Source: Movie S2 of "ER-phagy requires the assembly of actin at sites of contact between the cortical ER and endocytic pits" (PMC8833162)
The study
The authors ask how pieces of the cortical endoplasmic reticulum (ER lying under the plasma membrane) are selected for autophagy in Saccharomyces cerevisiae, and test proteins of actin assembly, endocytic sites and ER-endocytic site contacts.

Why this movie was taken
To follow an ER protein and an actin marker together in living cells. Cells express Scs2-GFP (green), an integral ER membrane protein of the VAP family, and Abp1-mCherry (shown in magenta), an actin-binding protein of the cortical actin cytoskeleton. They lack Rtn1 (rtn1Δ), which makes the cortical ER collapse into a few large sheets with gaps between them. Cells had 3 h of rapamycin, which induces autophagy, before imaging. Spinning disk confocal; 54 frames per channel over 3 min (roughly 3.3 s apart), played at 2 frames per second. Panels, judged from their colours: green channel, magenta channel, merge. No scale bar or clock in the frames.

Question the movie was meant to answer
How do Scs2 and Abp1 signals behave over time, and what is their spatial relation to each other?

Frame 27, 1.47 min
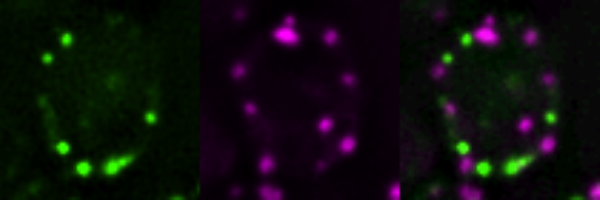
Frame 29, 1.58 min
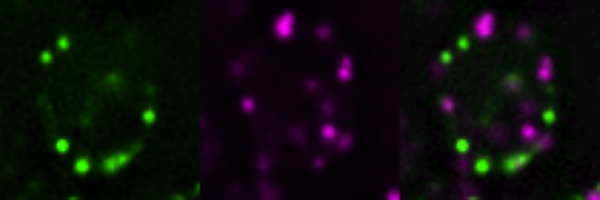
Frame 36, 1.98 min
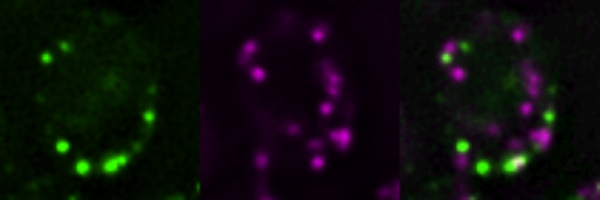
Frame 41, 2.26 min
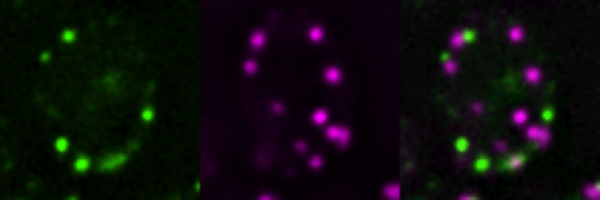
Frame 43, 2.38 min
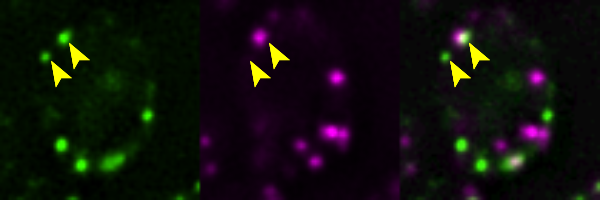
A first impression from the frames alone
Actin stays on one ER bar for about 90 s while that ER loses Scs2. Seen: weak Abp1 joins the tapering ER extension at 1.47 min, strengthens, and overlaps the bar in every later sampled frame. The Scs2 mass changes from the brightest compact focus in the cell to a dim bar, with Abp1 dominating its outer end. The two compact foci beside it stay bright and round, so general bleaching or a whole-cell focus change does not explain the loss well. Known: endocytic Abp1 patches usually last tens of seconds. Inference: the ER could be a place where endocytic sites recur, actin could be stalled there, or ER membrane could be spreading, moving out of plane or being removed where actin sits. The opposite trends of the two markers at one place are the notable part. Uptake for autophagy is not seen.

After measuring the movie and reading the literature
Long-lived actin spot; ER fading mostly focus change
In one yeast cell, one actin spot stayed over one bar of cortical ER for at least about 80 seconds, but the ER marker's apparent loss begins with a shift of the focal plane, and other slow actin spots in the same movie had no ER signal under them.

The tests that would decide this (z-stack, unsaturated Scs2, coat marker, perturbation) cannot be run on this file. What follows is one patch on one ER bar in one cell.

The actin half of the observation is real. A single Abp1 spot is followed without a gap in 28 of 28 frames, from 27 to the end, growing about 3.5-fold. At the 3 s spacing printed in Fig. 6C that is at least 81 s. Tracks here have a median of 6 frames (n=52), and a published Abp1-RFP lifetime is 17.8 s. A stricter test, Abp1 within 6 px of the Scs2 maximum, gives a longest run of only 12 frames, since that maximum wanders along the bar.

The Scs2 half does not hold as stated. The reader excluded a focus change because neighbouring foci stayed bright. But those foci appear, fade at frames 20 and 24-26, and return at 27 together. Cell width moves in reverse, 127 px at the start, 116-117 when foci are bright, 122-125 when they fade, 112 at frames 27-28, and ER of another cell at the top edge vanishes by frame 9 and flickers back at 20 and 25. The bar changes shape in the same 26-27 step. I infer that the plane left the bar's main mass for that of its neighbours. Clipping before frame 27 hides its true earlier course.

Some measurements go against this. After frame 29 the bar falls another 43%, against 17%, 9% and 4% for A, R and B (U1 falls 87%), and the focus relation fitted earlier does not predict the later values. A smaller real loss is therefore not excluded. Yet Scs2 under the patch resembles the rest of the bar, and detrended Scs2 and Abp1 vary in phase (+0.54). Nothing shows depletion where actin sits.

Persistence is not clearly tied to ER either. Of 8 tracks lasting 11 frames or more, 6 have no Scs2 under them, including one still for 21 frames at (116,24). Against this, duration correlates modestly with local ER signal in both movies (rho 0.33 and 0.34). In Movie S1, with Atg40 as ER marker, 0 of 66 tracks reach 11 frames; it is not a matched control.

The source paper reports transient overlap and shows only 15-42 s of this movie. What is left as new is one unusually long actin-ER overlap in a single plane. Stalled actin, repeated events, general slowing, and actin above or below the bar all remain open.

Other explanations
(a) Real loss or removal of Scs2 at the actin site. For: residual decline after frame 29 larger than in A, R and B. Against: onset with the focus step, no deficit under the patch, in-phase detrended changes, no inward-moving ER piece seen. 0.1.
(b) ER spreading along the cortex. For: longer, thinner bar at 27. Against: the same extension is visible at frames 15-23 and goes at 20 and 25 with focus. 0.1.
(c) Repeated endocytic events at one site, for the actin half. For: dips at frames 40 and 44. Against: never disappears; the frame-40 dip is shared by Scs2. Not separable without a coat marker. 0.25.
(d) Abp1 above or below the ER, overlapping only in projection: untested, single plane. 0.3.
(e) Bleaching alone: cytosolic green falls only from about 23.5 to 21 and R stays bright. 0.05.
(f) General slowing or light damage: patch retention at lag 6 is 0.17, 0.24, 0.19, 0.42 by quarter (0.17, 0.24, 0.08, 0.38 with all arrow areas masked). Steadier late focus would also raise it; the off-ER patch of frames 3-23 shows that slowness is not only late. 0.3. (c), (d) and (f) are not mutually exclusive.

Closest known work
Nearest: PMC8833162 (opened, source). Same movie, transient Abp1-Scs2 overlap. Left as new: one overlap of >=81 s, in one cell, single plane; no demonstrated Scs2 loss. Its ref. 35 (Encinar del Dedo et al., ER rim and endocytic contacts promoting actin assembly) was not found in the search and was not opened.
PMC4114835 (opened, passages): Abp1-RFP patch lifetime 17.8 s, Abp1-GFP 22.2 s; no ER marker.
PMC9276530 (opened, passages): TORC1 inhibition remodels yeast actin; no ER-linked long patch in what I read.
PMC6908435 (opened, passages): Abp1 patch dynamics without ER.
PMC6977972 and PMC9064294 (search abstracts only): about 20 s fission yeast patches; Ede1 condensates that recruit endocytic proteins, not tested here.

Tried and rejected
Antiphase of markers: detrended correlation positive. Local Scs2 loss under actin: none. False persistence from static yellow arrows: arrow areas dilated and masked, result holds. Green bleed-through as source of the Abp1 spot: in frames 6-23 the Scs2 bar is brightest yet the Abp1 channel there averages 19-27. Automatic Abp1 maxima for frames 6-15 in a check are arrow pixels, discarded. Cell width after frame 28: threshold failed, discarded, with its correlations. Repeated frames: none, all successive pairs differ. Lateral drift could contribute to the top-edge signal, but not to shrinking width. Literature searches found no direct match.

